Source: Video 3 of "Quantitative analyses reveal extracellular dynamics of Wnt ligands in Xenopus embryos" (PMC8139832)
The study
The authors use quantitative live imaging in Xenopus laevis embryos to examine how the secreted protein Wnt8 and the secreted Wnt inhibitor Frzb are distributed and move in the space between cells.

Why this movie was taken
It is an example of a fluorescence decay after photoconversion (FDAP) measurement on a very small area of a cell boundary. The embryo was injected with mRNA for Frzb fused to the photoconvertible protein mKikGR and imaged live by confocal microscopy at gastrula stage (about st. 10.5-11.5), in the animal cap. Green is unconverted mKikGR-Frzb; red is the photoconverted form. The blue box (20 pixels, 1.66 µm wide, 2.49 µm high) marks where 405 nm light is applied and where red intensity is measured. Single panel. Scanning is at 25 frames/s: 100 frames (about 4 s) before photoconversion, then 400 frames (16 s) after it. Playback is at real speed. No clock or scale bar is visible in the frames supplied.

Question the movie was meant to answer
What happens over seconds to Frzb photoconverted in a small area of the cell boundary?

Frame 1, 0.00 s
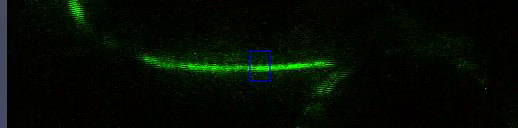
Cells of the gastrula animal cap are bathing their shared boundaries in Frzb, a secreted Wnt antagonist that binds ligands such as Wnt8 and keeps them from their Frizzled receptors. Cells translating the injected mRNA should export mKikGR-Frzb through the secretory pathway into the narrow cleft between neighbours. Earlier work indicates that Frzb there can associate with heparan sulfate proteoglycans on cell surfaces (PMC5719454), so molecules may alternate between docking and drifting.

Here unconverted mKikGR-Frzb lies along one continuous cell-cell boundary, while the flanking cytoplasm is nearly dark, so most detectable protein sits at the cell interface. Light microscopy cannot separate the cleft from the two membranes lining it. The intensity is somewhat uneven along the boundary, perhaps reflecting local binding sites. The segments near its ends probably belong to adjoining contacts, which look broad here mainly because alternate scan lines are offset.

No photoconverted Frzb stands out within the boxed segment, as expected before the 405 nm exposure. This steady-looking line cannot show whether individual molecules are fixed or constantly exchanging. Converting a small cohort will tell: bound Frzb should persist in the box, whereas mobile Frzb should leave within seconds as unconverted molecules replace it, with bleaching as an alternative cause of signal loss.

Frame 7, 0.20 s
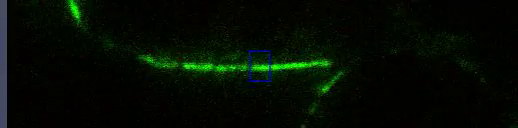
The Frzb pool between these cells holds steady over this fifth of a second, and no photoconverted protein appears in the box, so the boundary is still in its baseline state. The contacts look crisper by the end because the comb-like offset between scan lines disappears; the cells have not moved, and Frzb has not condensed.

With that blur gone, mKikGR-Frzb looks patchier along the part of the contact away from the branching junction, and the adjoining contact there resolves into a thin line. The patches could be places where Frzb docks: in earlier Xenopus work, Frzb preferentially associated with clusters of N-acetyl-rich heparan sulfate (PMC5719454). Scan noise or an uneven cleft could also contribute.

Steadiness does not mean immobility. A freely diffusing protein of this size could probably travel a micrometre or more in this time, unseen among identical unconverted molecules.

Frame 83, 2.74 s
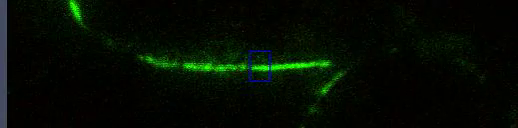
The Frzb pool between these cells is still at its resting level, with no photoconverted protein visible in the box. Over these two and a half seconds the cells hold their positions, and the boundary's brightness varies only by frame-to-frame flicker.

The useful result is that the unevenness persists: the same dim gaps and brighter stretches stay in place along the part of the contact away from the branching junction. That weakens my earlier suggestion of scan noise. Stable features of the boundary must shape the pattern, probably fixed docking sites such as heparan sulfate clusters, or variations in cleft width or focus. Individual Frzb molecules could still come and go through these sites, provided arrivals balance departures.

Repeated scanning causes no obvious loss of unconverted mKikGR-Frzb, so any bleaching is slow or masked by replenishment. This does not test how quickly the photoconverted form bleaches.

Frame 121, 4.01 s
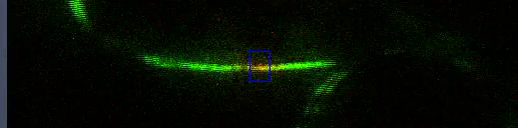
The 405 nm pulse has just turned part of the Frzb population at this boundary into a traceable cohort. In KikGR-type proteins, violet light cleaves the backbone beside the chromophore and irreversibly shifts its emission, so converted molecules keep their tag wherever they go. Photoconverted mKikGR-Frzb appears in a single step between 3.98 and 4.01 s, where none stood out before, while the unconverted signal in the box drops by almost a third. Much unconverted protein therefore remains, either because conversion was incomplete or because fresh Frzb has already moved in.

The converted signal is strongest within the box and remains clear for about 1 µm along the boundary on both sides, with a faint tail reaching 2 to 3 µm. Rapid diffusion of unbound Frzb along the cleft during the pulse could produce this, but so could violet light spilling past the box edges; one frame cannot separate them. The cells have not shifted, and the comb-like blur is scan offset again. The converted molecules still in the box provide the starting point: how far they fall, and how fast, will help separate mobile from docked Frzb.

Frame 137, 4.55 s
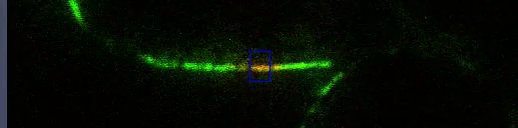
Much of the converted Frzb stays put: half a second after conversion, the cohort still stands out in the box without obvious dimming beyond frame-to-frame flicker. A freely diffusing protein of this size would probably escape a segment under 2 µm wide in well under 0.2 s. The molecules still visible are therefore probably docked, perhaps on heparan sulfate, or repeatedly recaptured after release. Any freely moving fraction may already have left before or during the first frames.

The converted signal's taper along the boundary has not clearly widened. Continued spreading of a visible cohort therefore looks less likely, and violet light spilling onto bound Frzb beside the box looks more likely, although fast molecules could be too dilute to see.

Away from the branching junction, unconverted mKikGR-Frzb shows the same gaps and patches as before the pulse once the scan offset disappears, so conversion has not visibly disturbed the binding landscape. Slower release from these sites could still emerge over the coming seconds.

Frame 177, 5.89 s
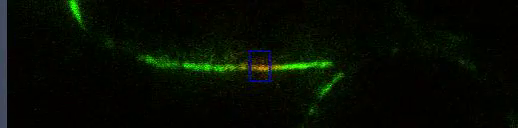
Most of the visible Frzb cohort is still held at its segment of the boundary almost two seconds after conversion, but a slow loss has begun. Averaged over this 1.3 s, converted mKikGR-Frzb in the box is about 10% below its level in the first half second, a fall that single frames hide in flicker. The converted zone on the branching-junction side weakens by a similar fraction, and the one on the other side hardly changes. No front of converted Frzb spreads along the cleft.

The unconverted pool offers a second test: rapid exchange of docked molecules should bring fresh Frzb into the box and shift the balance back toward the unconverted form. Instead both forms dim together, so the converted share stays constant. That speaks against fast exchange and fits lasting docking or repeated local recapture, probably on heparan sulfate. It also means that some of this early loss may be light-induced dimming rather than release, since unconverted Frzb in the flanks fades too. A fast, unbound fraction could still be passing through, too dilute to see.

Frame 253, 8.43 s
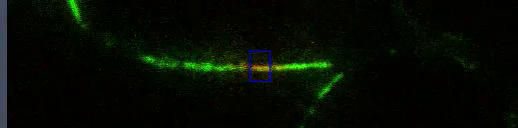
Frzb remains largely held at its segment of the boundary more than four seconds after conversion, while the slow loss continues. Converted mKikGR-Frzb in the box averages about 80% of its starting level over these 2.5 s. Its share relative to unconverted protein dips near 7.99 s but partly recovers by 8.43 s, so that dip is flicker superimposed on a gradual decline rather than a burst of release. Most of the visible molecules therefore turn over slowly, through docking or repeated recapture.

The mixed zone beside the box on the branching-junction side is informative too. It weakens instead of advancing, and unconverted mKikGR-Frzb still dominates beyond it. If bound Frzb were sliding freely along the membranes, this transition should blur outward over these seconds. The absence of that blurring points to relatively immobile sites, probably heparan sulfate clusters. Molecules that do detach may diffuse away too thinly to see, so loss without a spreading front fits release into a dilute pool, as well as bleaching.

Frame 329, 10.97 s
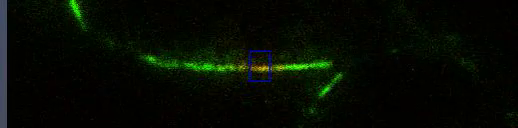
Frzb's visible cohort is still held in place about seven seconds after conversion, with no new phase of release. Converted mKikGR-Frzb in the box averages about 75% of its starting level and barely falls within this interval, and unconverted protein stays at about half of its level before the pulse instead of taking over. Exchange, or bleaching of the converted form, is slow on this timescale.

The longer wait also tests local hopping. Molecules that detach and rebind nearby should gradually broaden the converted zone, yet its edge toward the branching junction does not advance. The flank on that side loses converted signal, but it loses unconverted signal as well, and the boundary there has begun to shift very slightly, so part of that loss is probably optical. On the other side the zone stays nearly constant. The visible molecules are thus far less mobile than free protein of this size: recapture probably returns molecules close to where they left, or individual docking lasts seconds. Molecules that escape completely could still go unseen.

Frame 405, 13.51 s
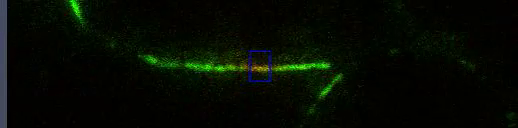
Frzb stays docked at its segment for another two and a half seconds, with no new burst of release. Converted mKikGR-Frzb in the box averages about 70% of its starting level by about 9.5 s after the pulse, and its edge toward the branching junction does not advance. The contact beyond that junction still shows no converted protein that stands out.

This persistence constrains turnover but does not show permanent attachment. If molecules left with a half-life of 2 s and were not recaptured, only about 4% would remain by now, far below what is seen. A half-life of ten seconds or more fits better. Unconverted Frzb in the box stays near half of its baseline, so newcomers have not fully replaced what was lost, although a modest exchange could hide in the general fading of the unconverted signal.

In other Xenopus work, most Wnt8 is bound to cell-surface scaffolds, and molecules occasionally released seem to diffuse away rather than being trapped on the adjacent surface (PMC7371957). Frzb may do the same, leaving most of the inhibitor stored locally while escaping molecules travel farther, too sparse to see here.

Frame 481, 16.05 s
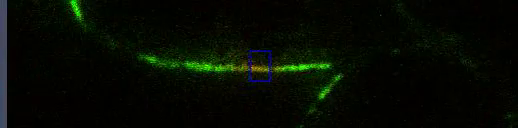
Frzb's visible cohort is still docked at its segment about 12 s after conversion, and the slow decline is again measurable. Converted mKikGR-Frzb in the box averages about two thirds of its starting level. The loss is lopsided: the half of the box nearer the branching junction dims, and so does the flank beyond it, whereas the other half is nearly steady. Uniform bleaching of the converted form would not produce that pattern.

Two explanations remain. Frzb could be leaving faster from the junction-side sites, or that stretch of the boundary could be tilting slightly out of the focal plane; it has shifted by about 0.1 µm, and unconverted Frzb there fades too. The converted zone does not advance toward the junction in either case, and the neighbouring contacts show no distinct converted protein.

A substantial Frzb pool therefore stays local for at least 12 s, probably held or repeatedly recaptured by heparan sulfate. Escape straight into a dilute free pool would leave no spreading front, so the part already lost may have been released.

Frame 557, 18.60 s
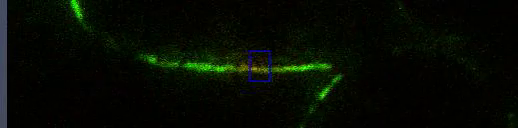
Frzb's docked cohort is still in place about 14.6 s after conversion, though it keeps thinning. Converted mKikGR-Frzb in the box averages just over 60% of its starting level during these 2.5 s. The weak look at 18.60 s partly reflects flicker, but it sits on a real downward trend. The loss continues to come from the half nearer the branching junction, and the edge there does not move outward.

Unconverted Frzb adds a separate clue. In the converted segment it remains near half of its level before the pulse, although that stretch was originally as bright as the boundary toward the junction. Bleaching of converted molecules could mimic their departure but could not restore the unconverted signal; only newly arriving Frzb could do that. The lasting deficit therefore suggests that much of the segment, probably on heparan sulfate, has not exchanged its occupants with the flanking pool. Partial refilling remains possible, because the flanks themselves have faded by about a fifth since the pulse, so a steady signal in the box may hide a modest gain.

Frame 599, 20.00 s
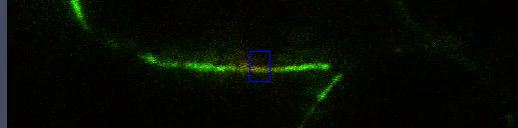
Frzb keeps part of its converted cohort docked to the last frame, about 16 s after the pulse, which completes the planned 400-frame follow-up. In the box, converted mKikGR-Frzb ends at a little over half of its starting level; a single exponential would put the half-life near 20 s, although the first seconds were somewhat faster. The half of the box away from the branching junction has lost about a quarter, and the half nearer the junction more than half.

No distinct converted signal builds up farther along the boundary. The converted-channel share there creeps up, but at the pace already present before the pulse, so this is not evidence of arriving Frzb. The junction-side stretch has shifted by about 0.2 µm and unconverted Frzb there has dimmed, so some of the lopsided loss is probably focus or tilt. Unconverted Frzb in the box remains at about half of its baseline.

So a substantial pool of Frzb turns over slowly or is recaptured locally, probably on heparan sulfate. Such docking could store Wnt inhibitor at a boundary, while any small free fraction travels farther unseen. A bleaching control is still needed to turn this decay into a release rate.

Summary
Animal cap cells secrete Frzb, a Wnt antagonist, and much of it collects at their shared boundaries. Earlier work links it there to N-acetyl-rich heparan sulfate (PMC5719454), so each boundary probably holds a docked store alongside a sparse free pool. From 0 to 3.98 s, unconverted mKikGR-Frzb stayed steady along one contact, with brighter and dimmer stretches fixed in place. By 4.01 s, the violet pulse had marked a cohort in the box and about 1 µm to either side. That cohort stayed local but declined slowly: averaged over the box it kept about 81% of its starting level up to 8.43 s, 70% up to 13.51 s, and a little over half at 20.00 s, about 16 s after conversion. A freely diffusing protein should leave so short a segment in well under a second. The loss was lopsided, strongest toward the branching junction, where the boundary also shifted by about 0.2 µm.

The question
Photoconverted Frzb falls gradually and incompletely: more than half of the visible signal stays in its small segment for 16 s, with an overall half-life near 20 s if treated as a single exponential. The movie answers the question partly. Frame 0.00 s shows the unconverted baseline, 4.01 s the new cohort, 8.43 and 13.51 s its slow decline, and 20.00 s the remnant. This fits docking or repeated recapture, and rules out free diffusion for most of the visible molecules. A fast fraction could have escaped during the pulse or the first frames, too dilute to see. In the first two seconds both forms dim together, and later some boundary movement contributes, so the measured decay is not a pure release rate. Bleaching controls and repeats are required to obtain one.

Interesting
1. Unconverted Frzb does not visibly refill the segment. The boundary was bright there at 0.00 s, yet from about 6 s onward the unconverted signal stays near half of that level. Exchange with flanking Frzb may be slow, or part of the converted loss may not be release. Moderate confidence, because the flanks fade by about a fifth and scanning could bleach newcomers. Test: measure recovery after photobleaching at several laser powers.

2. Bright and dim stretches of Frzb hold their positions, especially away from the branching junction. They could be clusters of docking sites, or variation in cleft width or focus. Persistence is fairly certain, the cause is not. Test: co-image heparan sulfate and a membrane marker, then apply heparinase.

3. Converted Frzb is lost unevenly: the half of the box nearer the branching junction loses more than half of its signal and the other half about a quarter, while the converted zone just beyond that other half hardly changes. Uniform bleaching cannot produce this. Release could differ between sites, but unconverted Frzb dims on the junction side too, so tilt or focus drift probably contributes. Low confidence in a biological cause. The zone itself does not widen detectably. Test: repeat on many boundaries with a membrane marker to correct for movement, comparing normal Frzb with a heparan sulfate-binding mutant.

